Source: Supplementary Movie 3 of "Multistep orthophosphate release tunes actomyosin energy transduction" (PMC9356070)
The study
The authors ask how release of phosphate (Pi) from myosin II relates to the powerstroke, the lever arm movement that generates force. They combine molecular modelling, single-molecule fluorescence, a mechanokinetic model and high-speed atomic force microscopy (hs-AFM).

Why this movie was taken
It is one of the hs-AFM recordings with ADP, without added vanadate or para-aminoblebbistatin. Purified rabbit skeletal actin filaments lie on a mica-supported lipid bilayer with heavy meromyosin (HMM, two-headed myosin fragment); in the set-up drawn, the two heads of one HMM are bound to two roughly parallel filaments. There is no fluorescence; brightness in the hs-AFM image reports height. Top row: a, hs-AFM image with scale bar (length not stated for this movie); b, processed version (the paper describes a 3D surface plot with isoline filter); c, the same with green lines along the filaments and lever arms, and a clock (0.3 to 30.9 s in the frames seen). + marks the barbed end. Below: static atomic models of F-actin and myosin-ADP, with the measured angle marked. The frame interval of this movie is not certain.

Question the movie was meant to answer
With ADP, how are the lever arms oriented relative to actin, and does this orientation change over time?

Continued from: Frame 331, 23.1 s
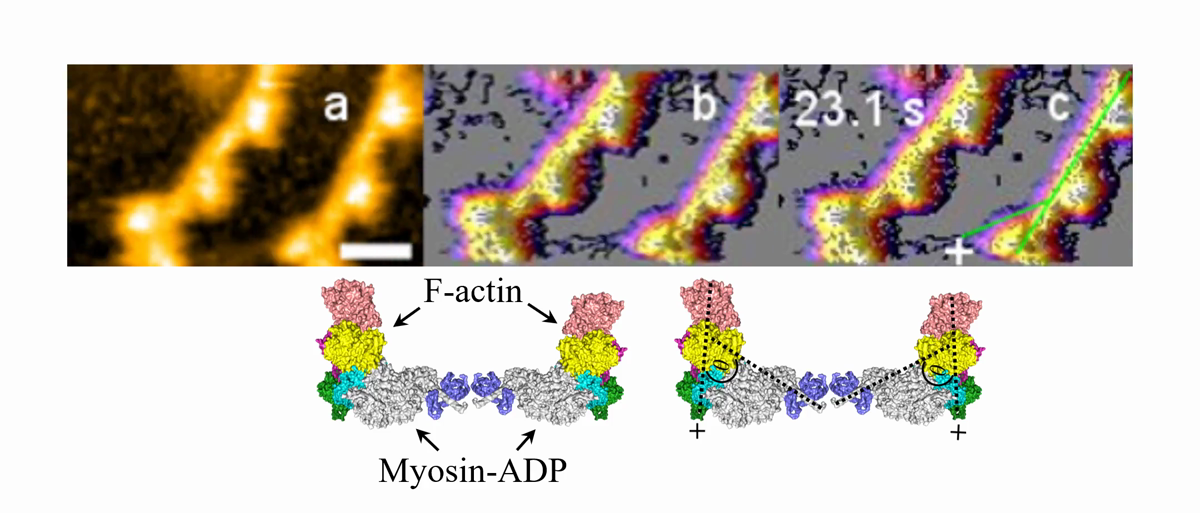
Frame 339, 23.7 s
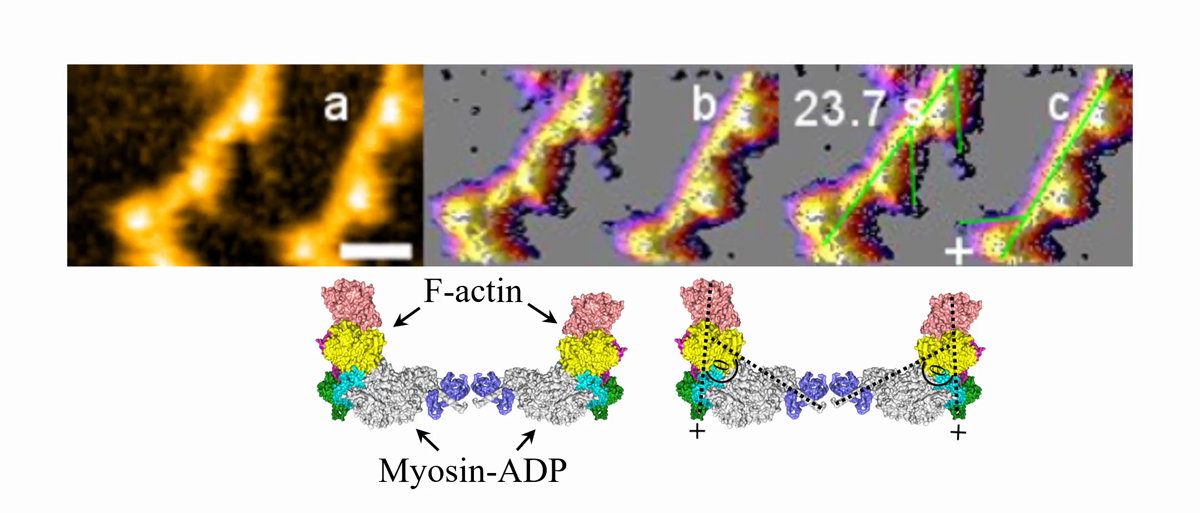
The HMM heads keep their post-powerstroke orientation, now shown by neighbours on the same actin filament. The left filament's middle and pointed-side heads are traced together at 23.4 and 23.7 s, supporting separate bound heads. Both arms are acute and nearly parallel, closing together from about 50° to 40°. That shared change argues for scan distortion, tracing error or a common pull rather than two independent strokes. The right arm opens from about 36° to 52° between 23.1 and 23.4 s, then holds, still toward the barbed end, as expected of a compliant ADP-bound head.

At 23.1 and 23.4 s low material runs from the right head toward the left filament's barbed-most body. By 23.7 s it no longer does. Instead a thin, low extension drops from the pointed-side head toward the right head, and only a faint trace lies between the right and middle heads, although background speckle falls. These are probably distal levers or head–tail junctions, perhaps of more than one HMM, so the right head's partner remains uncertain.

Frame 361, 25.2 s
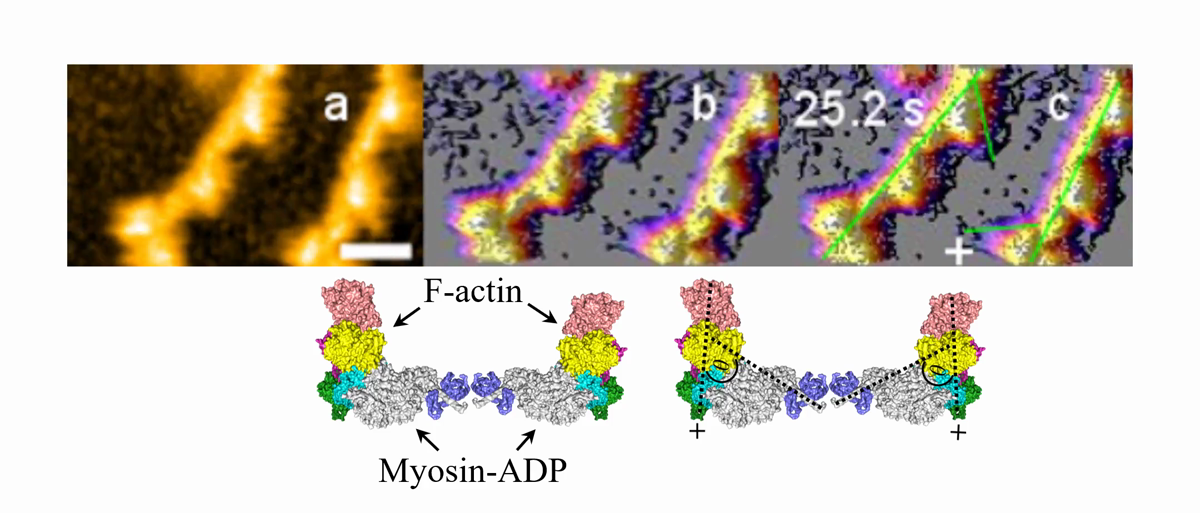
The HMM heads stay bound with every traced lever arm leaning toward the barbed end, but their shared junctions now look interchangeable. Thin, broken material links the right arm to the left filament's middle head at 24.0 s, and more continuously at 24.6 s. By 24.9 s a single strand runs instead toward the pointed-side head, and by 25.2 s neither link is resolved. This weakens my earlier preference for the barbed-most body as partner. Two HMMs could meet here, or one flexible tail junction could be shifting or dragged by the probe.

The right arm opens unevenly, from about 53° at 23.7 s through 69° at 24.3 s to about 76° at 24.9 s, when its short trace lies along the strand to the pointed-side head, then returns to about 58° by 25.2 s. That fits a pulled, compliant arm rather than a reversed stroke. The left arms also open and partly close: the pointed-side one reaches about 74° at 24.0 s and the middle one about 69° at 24.3 s, so they do not move in step. The middle head, slimmer at 24.9 s and untraced thereafter, still marks its site, so detachment is unlikely.

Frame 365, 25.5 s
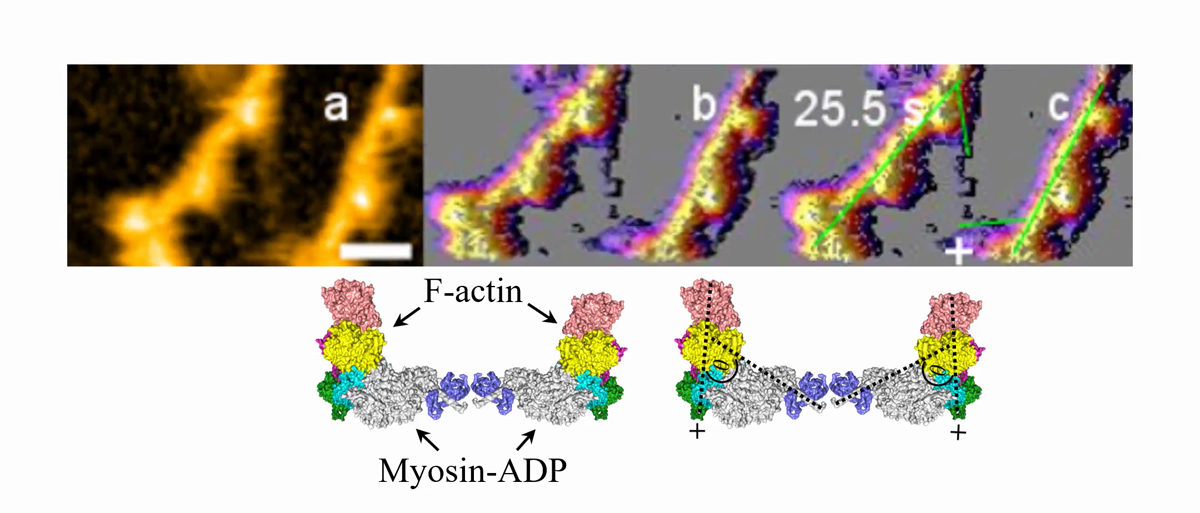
The ADP-bound heads keep their post-powerstroke orientation while the link between them becomes visible again. A thin, broken strand now drops from the tip of the left filament's pointed-side arm to near the tip of the right arm. It stands out even though background speckle has fallen, so it is probably real, low-lying protein such as the head–tail junction. This repeats the strand toward the pointed-side head at 24.9 s, which favours that head as the right head's current partner, though a second HMM remains possible.

Both traced arms stay acute toward the barbed end, about 50° on the left and 57° on the right, with changes too small to separate from tracing error. The right head is lower and stretches farther into the gap, perhaps flexing or being dragged by the probe. Because its arm is no wider than before while linked, the wider pose at 24.9 s cannot be explained simply by the link being present. Filaments and heads shift together, so this is drift, not stepping.

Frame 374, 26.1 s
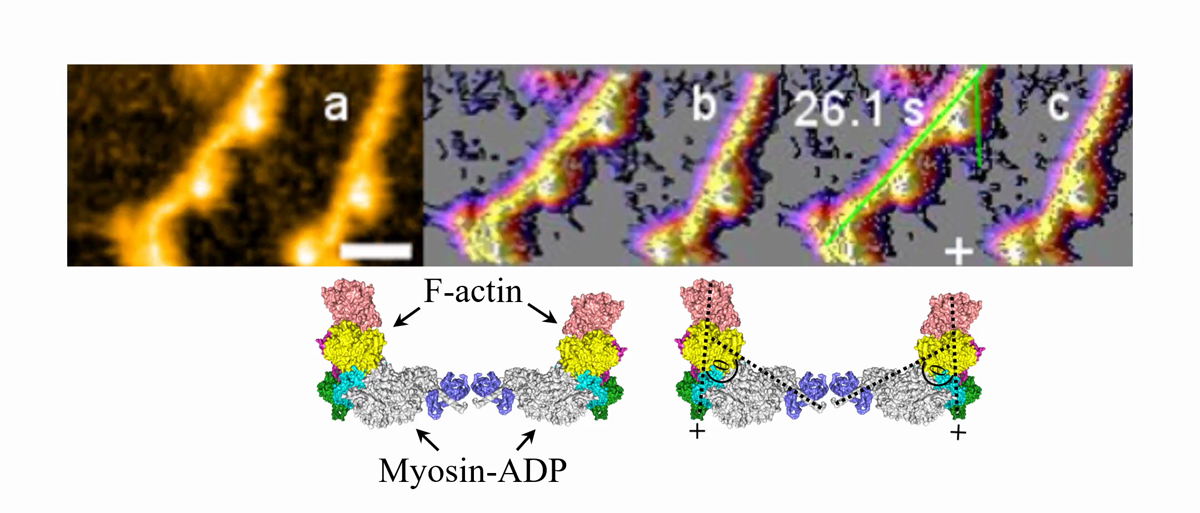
The right head recovers from a stretched, low state without leaving its site on actin, as expected of a strong ADP-type bond holding while the distal part of the molecule stays mobile. Its projection is ragged and low at 25.8 s, then compact and tall by 26.1 s, much like its collapse and recovery around 16 s. Relief of strain or probe dragging could explain this; fast release and rebinding is possible. With no trace on it, its lever angle is unknown.

On the left filament, the authors trace the middle head's arm at 25.8 s and the pointed-side arm at 26.1 s, at about 47° and 44°. Both are acute toward the barbed end; the latter is only slightly more closed than at 25.5 s, so compliance or tracing error suffices.

The strand is lost by 25.8 s, and the fragments at 26.1 s cannot be separated from the increased speckle. Neighbouring protein is leaving too. A lobe on the right filament's outer side, toward its pointed end, disappears after 25.5 s and stays absent, and the tall barbed-most body on the left filament shrinks by 26.1 s. Both are probably HMM detaching or being swept off.

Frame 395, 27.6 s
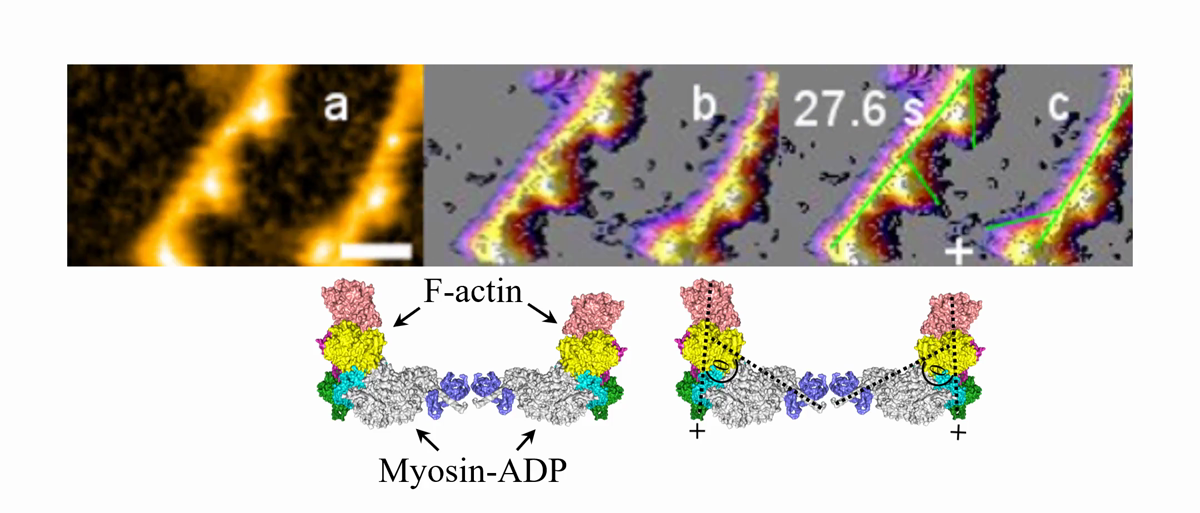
The left filament loses its barbed-most body between 26.1 and 26.4 s and straightens, so the bound protein had probably been bending or pinning it; the HMM probably detached or was swept off. The two remaining left heads then move independently, so their arms are individually compliant rather than turning together with the filament, as their shared change at 23.4–23.7 s allowed. The pointed-side arm stays between about 42° and 49°. The middle arm lies closer to actin at 26.7 s, about 35°, then opens to about 73° by 27.6 s, still on the barbed side. Its lobe stays tall in place, so the motor domain probably holds its ADP grip while the lever flexes.

The right arm does the opposite: it is open to about 74° at 26.4 s and nearly perpendicular, about 87°, at 26.7 s, then closes to 57° by 27.0 s and 45° at 27.6 s. Without ATP this is more likely relaxation of strain than a fresh stroke, though the open trace is short. Broken fragments hang below the pointed-side head from 26.4 to 27.0 s, on the side to which the right arm opens, so a pull from there is possible. By 27.6 s the right head is lower, with only diffuse low material ahead of it, and its partner remains unknown.

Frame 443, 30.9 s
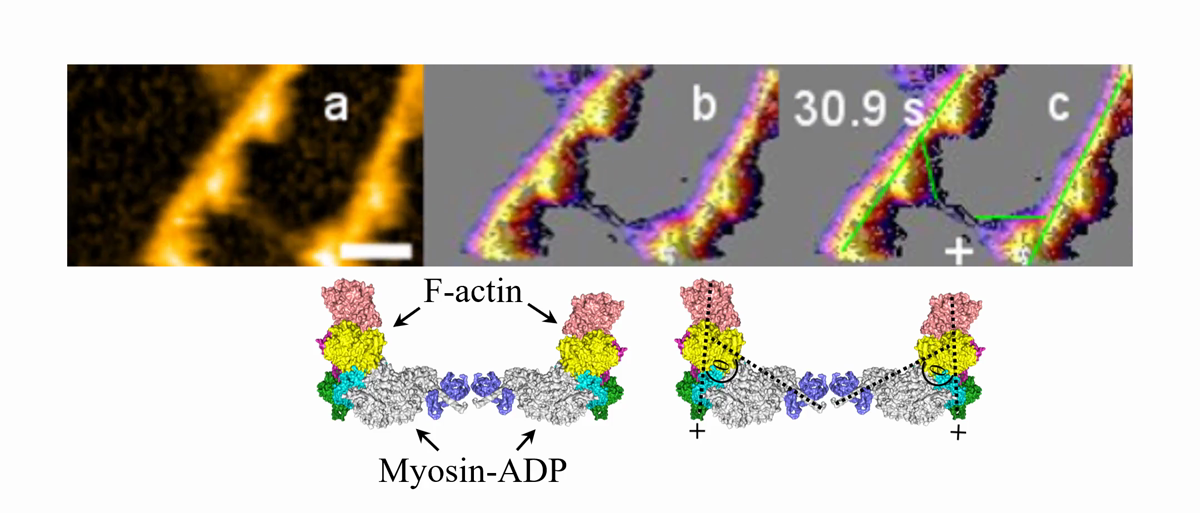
The HMM ends as the drawn geometry predicts: ADP-bound heads on separate filaments, lever arms toward the barbed end, joined through a junction. The left middle head, now the barbed-side one of the two left, closes its arm from about 73° at 27.6 s to 44° at 28.5 s, reopens to about 68° at 30.3 s and closes to 47° by 30.9 s. The right arm opens from about 45° to 50–59°, then to 70° at 29.1 s, and stays near 62–72°, still acute. Both lobes keep their sites, so compliance under changing strain explains this better than strokes.

A strand from the right head to the barbed-side left head is visible in most frames from 28.2 to 30.0 s, is poorly resolved at 30.3 s, and forms the clearest bridge at 30.9 s, against little speckle. At 29.4 and 29.7 s broken material also descends from the pointed-side head toward the same place, so two links seem to converge on the right head at once. HMM has only two heads, so these three heads cannot all belong to one molecule; at least two HMMs probably meet here, with the barbed-side head the more persistent partner.

Over the recording, the arms keep a preferred post-powerstroke orientation but not a fixed angle, with no sustained reversal.

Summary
HMM carries two motor heads that grip actin, each with a lever arm, and the arms meet at a shared junction. With ADP and no added phosphate analogue, the heads bind strongly in a post-powerstroke state.

From 0.3 s, heads on two filaments project into the gap, with their arms mostly slanted toward the barbed end. Until about 20 s the right arm held a fairly constant acute angle, about 32–54°. The left arms averaged about 67°, and the barbed-side one reached roughly perpendicular at 4.8, 13.5, 15.3 and 18.3 s and passed it at 12.0 s (about 104°), closing again each time. The right head collapsed to a low remnant at 16.2 s and recovered by 17.1 s.

At 20.4 s the right filament's heads lay farther toward the barbed end while the left filament stayed in place with new heads on it, so continuity of the pair is uncertain. Afterwards arms stayed on the barbed side, the widest being the right arm at 26.7 s (about 87°). The left filament lost its barbed-most body and straightened by 26.4 s. Thin links appeared intermittently and were clearest at 30.9 s. Neighbouring bodies came and went, probably weakly held HMM. Flexing under strain explains the angle changes better than strokes, which ADP cannot power.

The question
The movie answers this partly. With ADP, the lever arms predominantly point toward the barbed end, as expected after a powerstroke; 0.3, 25.2 and 30.9 s show this on both filaments. The traces average about 54°, with a spread of 15°, close to the 54 ± 12° the authors report for ADP heads between parallel filaments. Orientation does change, but as reversible fluctuation rather than a lasting swing: only about 6% of traced arms exceed 80°, and they recover within about a second.

Three limits remain: angles come from the authors' traces of short, faint arms; traced heads sometimes change; and the 20.4 s discontinuity breaks identity. In a companion recording with ADP and vanadate, arms wider than 80° are commoner, about a third of a small set, which fits a more open state there. A single wide arm here therefore cannot be classified by angle alone, and this movie by itself cannot show how phosphate release relates to the stroke.

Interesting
First, the two arms differ, and the difference shifts. Before 20.4 s the left is the more open and variable; in the last two seconds the right often is. Strain may be shared unequally between partners, depending on their binding sites. Confidence is low to moderate, because heads may differ after the jump. Blind tracing of many pairs, compared with single-headed S1 and with filament spacing, would test this.

Second, the right head becomes low and ragged at 16.2 and 25.8 s, then recovers at its site. This could be flexing, probe compression or brief release and rebinding. The recovery is clear; its cause is not. Varying probe force and scan direction, with faster imaging, would help.

Third, the link reaches different left heads: the pointed-side one at 24.9 and 25.5 s, the barbed-side one at 30.9 s, and apparently both at 29.4 and 29.7 s. One HMM cannot supply three heads, so two HMMs probably meet near the right head. Confidence is moderate, because the strands are faint. Sparse HMM with a tagged tail would identify true pairs.

